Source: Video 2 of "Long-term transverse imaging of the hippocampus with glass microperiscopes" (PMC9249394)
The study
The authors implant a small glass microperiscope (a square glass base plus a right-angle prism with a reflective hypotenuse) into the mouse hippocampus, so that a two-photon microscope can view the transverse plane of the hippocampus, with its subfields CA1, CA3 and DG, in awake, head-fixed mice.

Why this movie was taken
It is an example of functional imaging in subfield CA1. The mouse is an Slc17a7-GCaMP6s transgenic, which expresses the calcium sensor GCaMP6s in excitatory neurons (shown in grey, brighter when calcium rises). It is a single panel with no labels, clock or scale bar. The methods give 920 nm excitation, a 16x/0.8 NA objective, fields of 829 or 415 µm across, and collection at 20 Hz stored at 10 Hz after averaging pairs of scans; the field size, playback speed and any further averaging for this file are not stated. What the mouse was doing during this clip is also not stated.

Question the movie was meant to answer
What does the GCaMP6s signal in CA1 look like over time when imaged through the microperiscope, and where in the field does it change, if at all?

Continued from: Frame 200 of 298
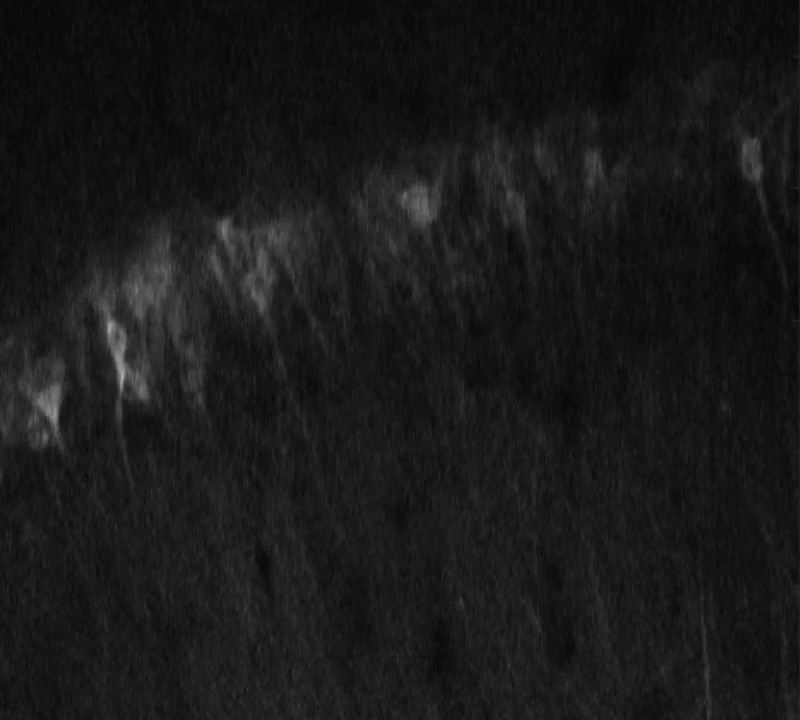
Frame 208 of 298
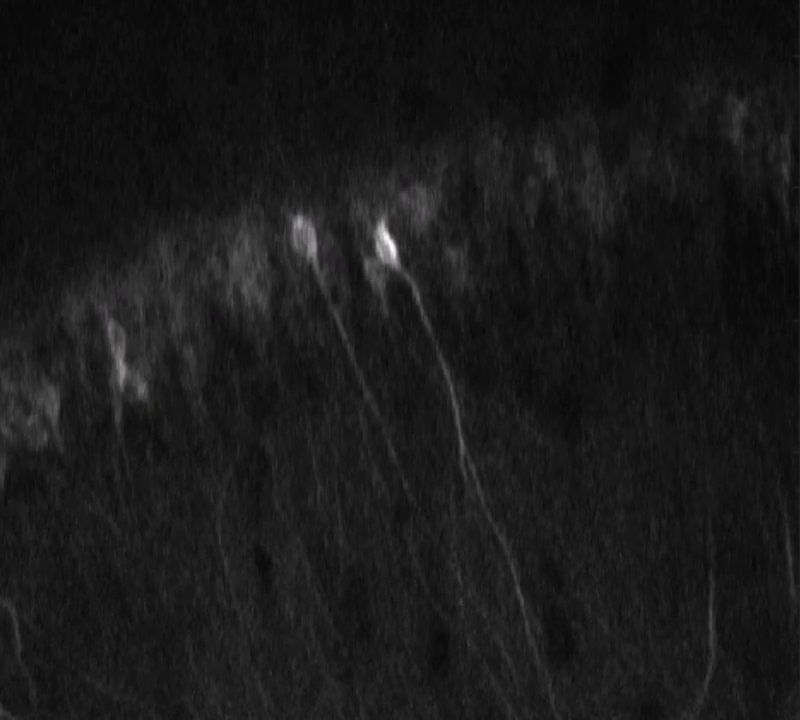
Two mid-layer pyramidal neurons now dominate the section. They begin to brighten within a frame or two of each other, and both rise for the rest of the interval along unchanged dendrite paths. Near-simultaneous onset could mean shared input. In each, the dendrite leads the soma by only about a frame at half-rise. Dendritic calcium signals rise and decay faster than somatic ones in cortical pyramidal cells (PMC6974354), so a slight lead is expected from bursts that fill the whole cell and need not mean that the dendrite fired first.

Other cells are ending their transients. The far-end neuron fades over about eight frames, soma and trunk together. The slender rimmed neuron peaks and then dims in place with its trunk. In distal radiatum a straight dendrite segment fades as another, which hooks at its end, brightens beside it. For a frame or so both are visible side by side, so they are two dendrites, probably of two cells, changing in opposite directions. Several faint, parentless radiatum dendrites also appear, as expected when the parent somata lie outside this thin section.

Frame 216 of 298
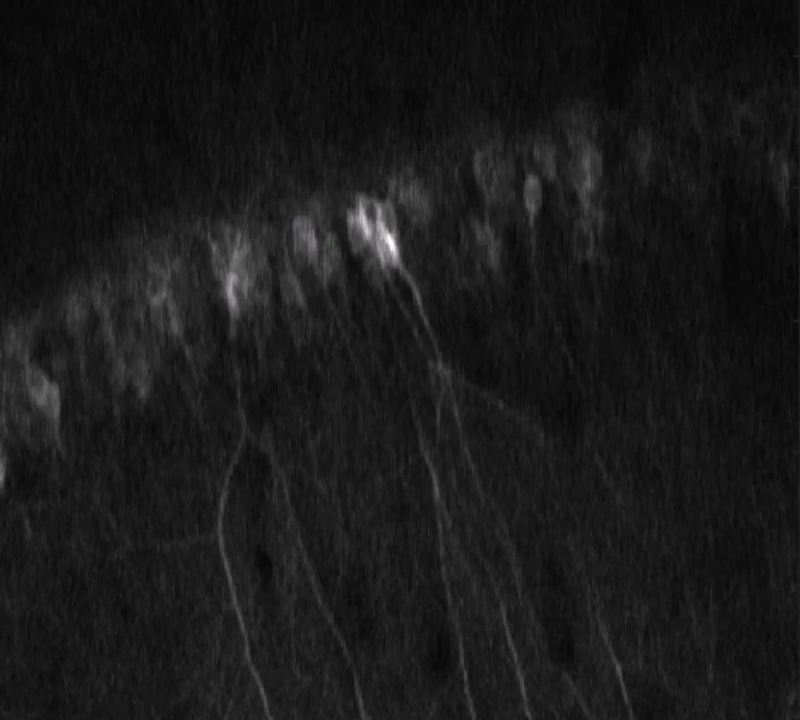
A further group of pyramidal cells becomes active as one of the two dominant neurons fades. A neuron toward the near end emerges from a diffuse glow with a bright lower soma and a forked apical dendrite. Its two deep limbs reach half of their rise only a frame or two before its trunk and soma. That small lead fits faster calcium signals in thin dendrites during a burst that fills the whole cell, and locally driven dendritic calcium is also possible.

Of the two dominant neurons, the one nearer the near end dims, its long dendrite fading slightly ahead of the soma. The other stays bright while a neighbouring soma, faint at first, brightens beside it. With that neighbour come several dendrites on different courses, one with an oblique side branch, while the first cell's own trunk keeps its path. The hooked distal segment fades away. A far-end soma appears with a thin trunk.

Many somata and dendrites brighten in the same few frames, so shared drive is likely, although its source was not recorded. The vessel gaps hold their contrast and position through the change, which argues against a shift in depth.

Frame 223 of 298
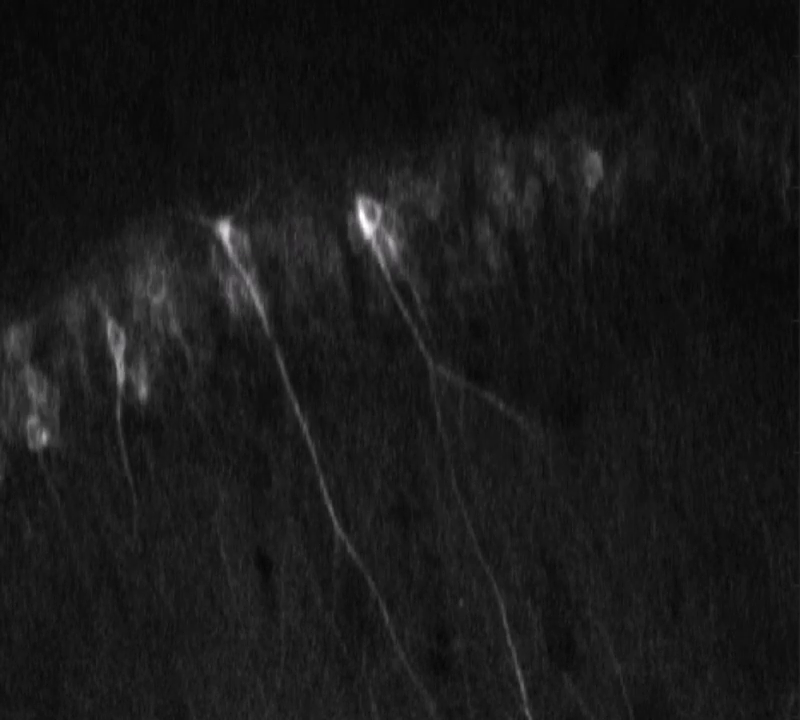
One set of CA1 cells decays while the next fires. Where the forked neuron fades, a different neuron lights up whose soma sits at the oriens border, with short basal dendrites and a long apical dendrite crossing the layer into radiatum. Its soma, trunk and deep dendrite begin to rise within a frame of each other and climb in parallel, as expected if backpropagating spikes load the whole cell with calcium. The two cells overlap, so for a few frames both outlines are visible before the forked one is gone.

In the bright mid-layer pair, one soma and its trunk dim while its neighbour resolves into a cytoplasmic rim around a dark nucleus. The oblique branch stays as that neighbour's trunk strengthens, so it is probably its branch. At the near end the slender rimmed neuron seen at frame 200 brightens again in its old outline, with its trunk, while a small far-end soma fades.

These exchanges happen with the vessel gaps and the tiny radiatum point unchanged, so separate calcium transients in crowded, overlapping cells explain them better than a moving section.

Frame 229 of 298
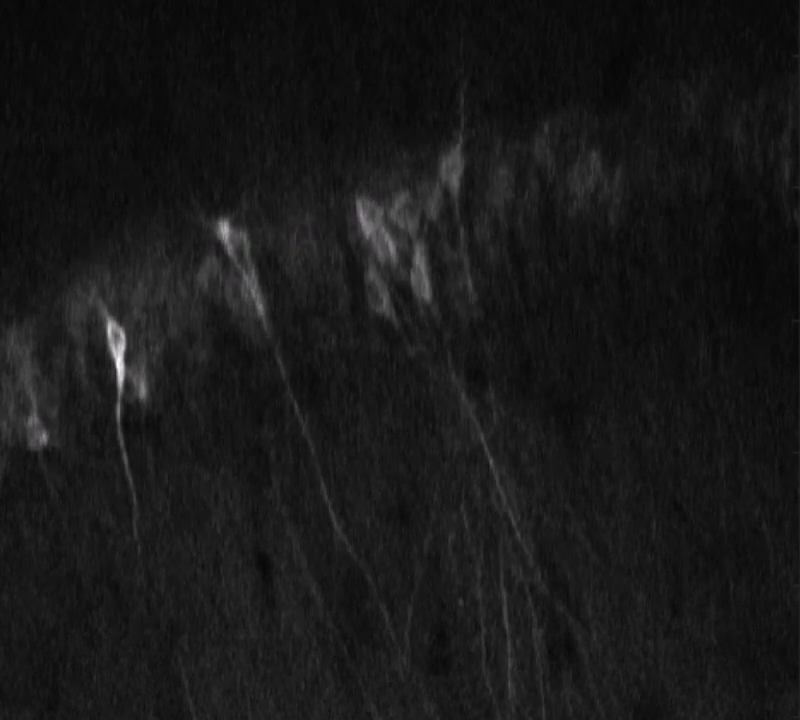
Calcium passes to another cluster of mid-layer pyramidal cells. The rimmed mid-layer neuron dims steadily with its trunk and oblique branch, while several dim somata brighten together around it, some with darker centres, and new dendrites on different courses appear in radiatum. A spindle-shaped soma farther along the layer also appears with a thin process running into oriens, either a basal dendrite or an axon. Old and new outlines are visible side by side as one fades and the others rise, as overlapping neighbours with separate calcium transients should look. Their joint start hints at shared input, but the cause was not recorded.

Two other cells show calcium in a fixed outline. The oriens-border neuron keeps its place as its deep dendrite falls to half before its soma does, and a dim, elongated neighbour becomes visible beside its trunk. The slender rimmed neuron at the near end keeps brightening within the same outline, and its trunk becomes traceable farther.

The vessel gaps in radiatum do not change, so the depth of the section is probably steady.

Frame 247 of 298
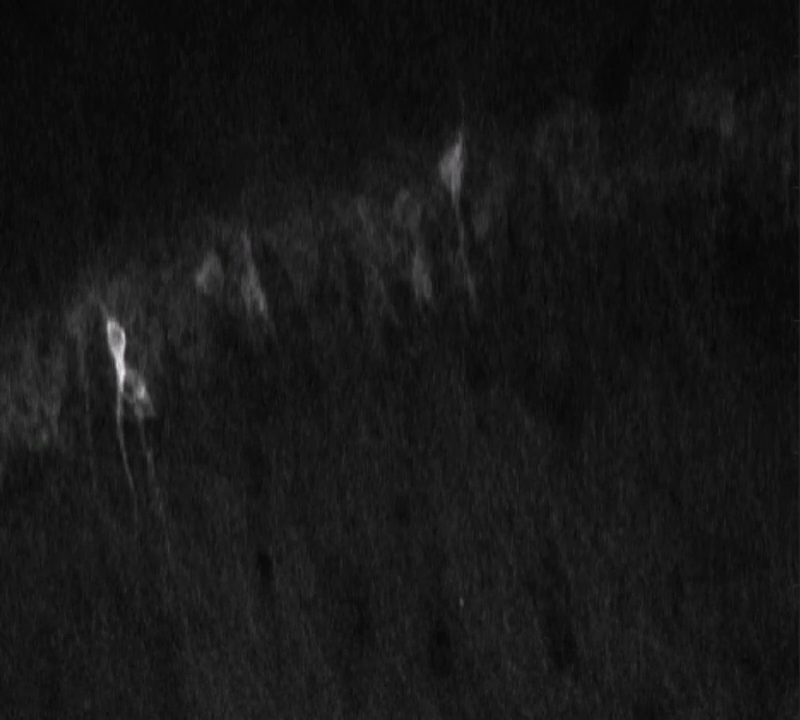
Falling calcium explains most of this interval, as pyramidal activity subsides into a lull. The oriens-border neuron loses its long apical dendrite first, its soma following more slowly and uncovering a dim, elongated neighbour beside its trunk. Meanwhile one mid-layer soma and a nearby radiatum dendrite brighten briefly, and only later do that dendrite and its neighbours fade almost completely. The mid-layer somata dim in place, keeping their arrangement, as resting GCaMP6s cells should. Staggered fading, dendrites before somata, fits separate transients.

Not every cell quiets. The spindle-shaped soma with the oriens process brightens and then declines slowly while that process fades. The slender rimmed neuron at the near end stays bright, which suggests that it keeps firing. Beside it, at the site of the spindle cell from frame 102, a soma emerges with a cytoplasmic rim and its own apical dendrite, probably through new firing.

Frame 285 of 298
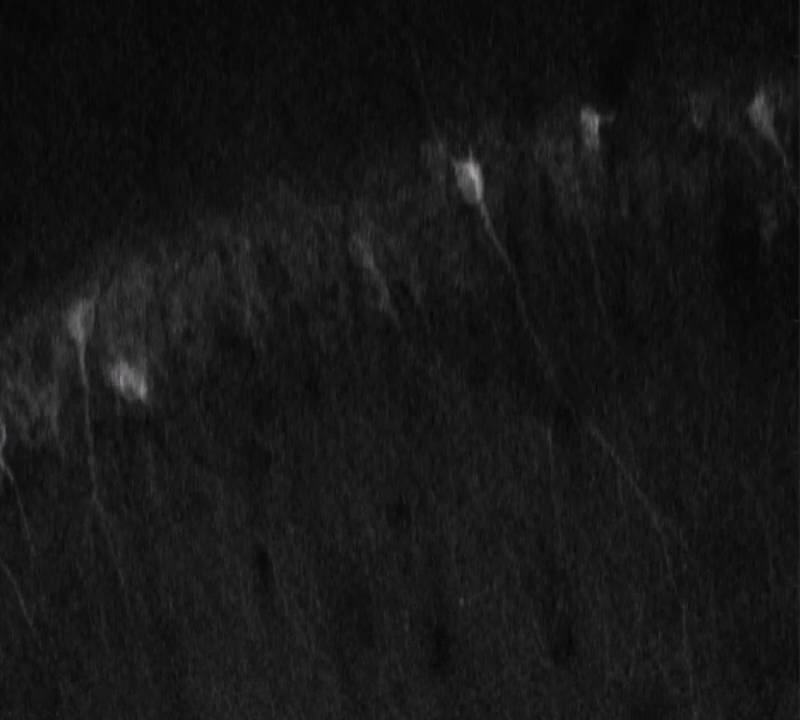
The lull ends as pyramidal cells along the layer fire one after another, several for a second or later time. The small soma at the oriens border toward the far end, already seen at frame 164, lights up again in the same outline with its long dendrite. Soma and dendrite start together, then the dendrite falls to half within a few frames while the soma stays, as faster clearance in thin processes predicts. The lower of the two mid-layer neurons from frame 110 also returns with its trunk, holds, then dims in place. The upper one returns faintly.

At the near end, the slender rimmed neuron fades over some thirty frames, soma and trunk together, until its outline is lost. Its rimmed neighbour first brightens, then loses its trunk as a filled oval soma overlapping the same site becomes the brighter of the two. The cell beside them gains a soma and a forking dendrite.

The second spindle-shaped cell dims in place, and an adjacent, overlapping neuron begins to fire. That neuron's soma, trunk and deep dendrite start within a frame or two, and the dendrite nears its plateau sooner than the slower soma. An oriens process shows later.

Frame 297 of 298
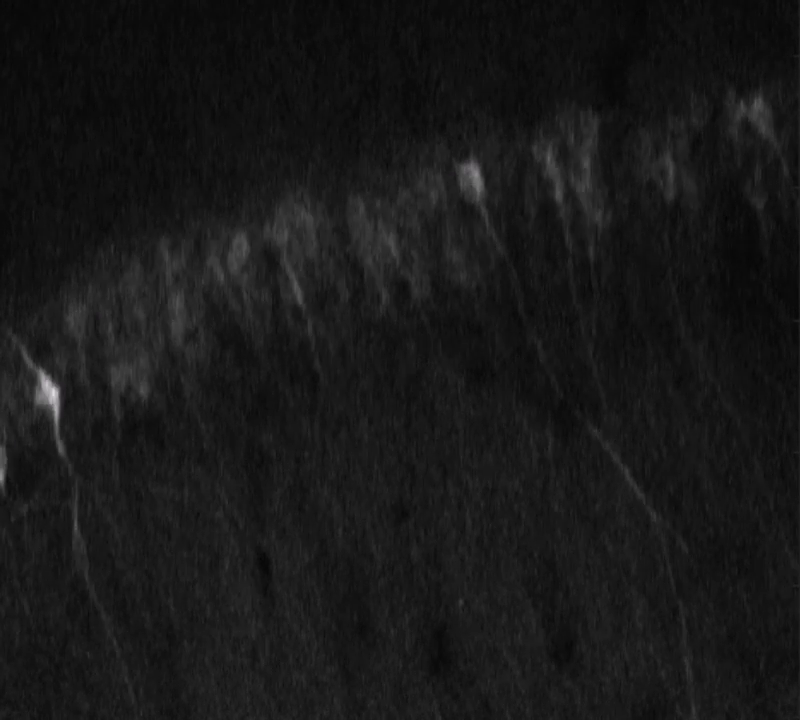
A near-end pyramidal neuron fires a probable burst at the end of the clip. Its soma, proximal trunk, a process into oriens and the deep apical dendrite all start to brighten within about a frame of each other near frame 294 and climb together. That is what backpropagating spikes should produce at this time resolution. It lies close beside the triangular cell seen earlier, but its outline differs, so it is a new cell.

Beside it, the fork-dendrite neuron dims and loses its dendrite before its soma, as clearance predicts. In the mid-layer, the second spindle cell's neighbour regains its distal dendrite while its soma holds, and then its soma starts to dim. A small further burst could do this, since dendritic signals fall and recover faster than somatic ones, and local dendritic calcium is also possible.

Many dim somata also brighten together along the layer, some with new trunks, as the small far-end soma fades. The rise is in the cell layer, while radiatum and oriens change little and the vessel gaps stay put, so a modest shared rise in calcium is more likely than a change in depth.

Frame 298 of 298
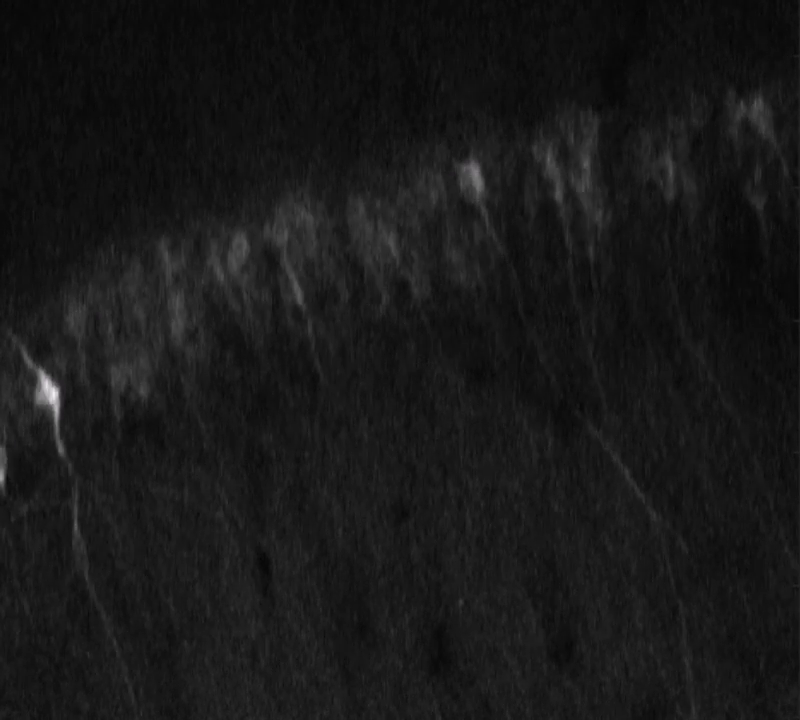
CA1 activity looks almost the same over this last single-frame step. The near-end pyramidal neuron is still climbing slightly, with its soma, oriens process and apical dendrite all bright, so its burst has probably not ended. The mid-layer neuron and its deep dendrite keep the same course. GCaMP6s changes slowly relative to one step, so little else should show.

Across the whole clip, the largest signal changes are in individual pyramidal somata and their apical dendrites in radiatum, while oriens stays mostly dark apart from a few thin processes. Three features make calcium the best explanation. The vessel gaps and a tiny bright point in radiatum keep their place and shape, many cells return in the same outline after silence, and dendrites usually fade before a soma that stays put. Shifts of a few micrometres cannot be excluded without a calcium-independent marker.

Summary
CA1 pyramidal cells pack their somata into a curved layer and send apical dendrites into radiatum. From other work, spikes admit calcium that GCaMP6s reports as slow transients, and inhibition keeps firing sparse. Times are frame numbers, because the frame interval is unknown. Frame-to-frame noise suggests each frame is a running average of about ten, so even abrupt onsets appear as ramps.

At frame 1 most somata are dim. A few cells brighten by 10, then many somata and radiatum dendrites rise together at 18-27, the widest dendritic event of the clip. The rim-shaped neuron dominates 34-85. At 86-148 near-end cells, the spindle cell and a mid-layer pair fire, some repeatedly. An overlapping wave runs along the layer from 150, peaking by about 190. Others dominate at 201-235, a lull follows by 247, and further cells fire by 298.

The vessel gaps and a tiny bright point in radiatum keep their place and shape throughout, and lateral movement is negligible. Calcium in separate, often overlapping cells therefore explains the changes. Depth shifts of a few micrometres cannot be excluded.

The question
Largely answered. In CA1 the GCaMP6s signal is sparse and changes strongly over time. Individual pyramidal somata along the whole layer brighten and dim, together with apical trunks and dendrites deep in radiatum (compare frames 1, 26, 72, 187, 223 and 298). Oriens stays mostly dark apart from a few basal or other thin processes, and diffuse radiatum signal changes little. Clear calcium events are the spindle cell's rise and in-place decay (94-148), its later return (peak near 171), the slender rimmed neuron's two transients (198-210 and 222-274) and the oriens-border cell's rise and decay (217-240). The movie cannot show how many spikes occurred or what behaviour drove them.

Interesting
1. Some pyramidal cells return after silence in the same outline: the spindle cell (peaks near 29, 102 and 171), the mid-layer pair (112, 141 and about 262), the slender rimmed neuron (205 and 222-274) and an oriens-border soma toward the far end (165 and 259). A recurring subset may be recruited, perhaps place cells; in head-fixed mice on a floating track, CA1 place cells were active in about 72% of laps (PMC7906988). Confident about the return, not its cause. Test: record position over many laps, with a calcium-independent red marker.

2. Onsets cluster in time, notably at 10-25, about 150-160, 200-216 and 290-298, more than randomly time-shifted onsets would. At 18-21 most bright radiatum dendrites reach half-rise together. Shared CA3 drive, locomotion or a sharp-wave event could do this. Moderate confidence in the clustering, low in any cause. Test: record field potentials and running.

3. Soma and dendrites start within a frame or two of each other, but deep dendrites usually fall first (spindle cell: half by 108 against 114). GCaMP6s transients are also slower in somata than dendrites in cortical pyramidal cells, where almost all tuft events also appear in the soma (PMC6974354). Faster clearance in thin processes could explain both. Parentless radiatum dendrites may belong to somata outside the section or be local events. Test: fast multiplane imaging of sparsely labelled cells, with calcium-channel block.

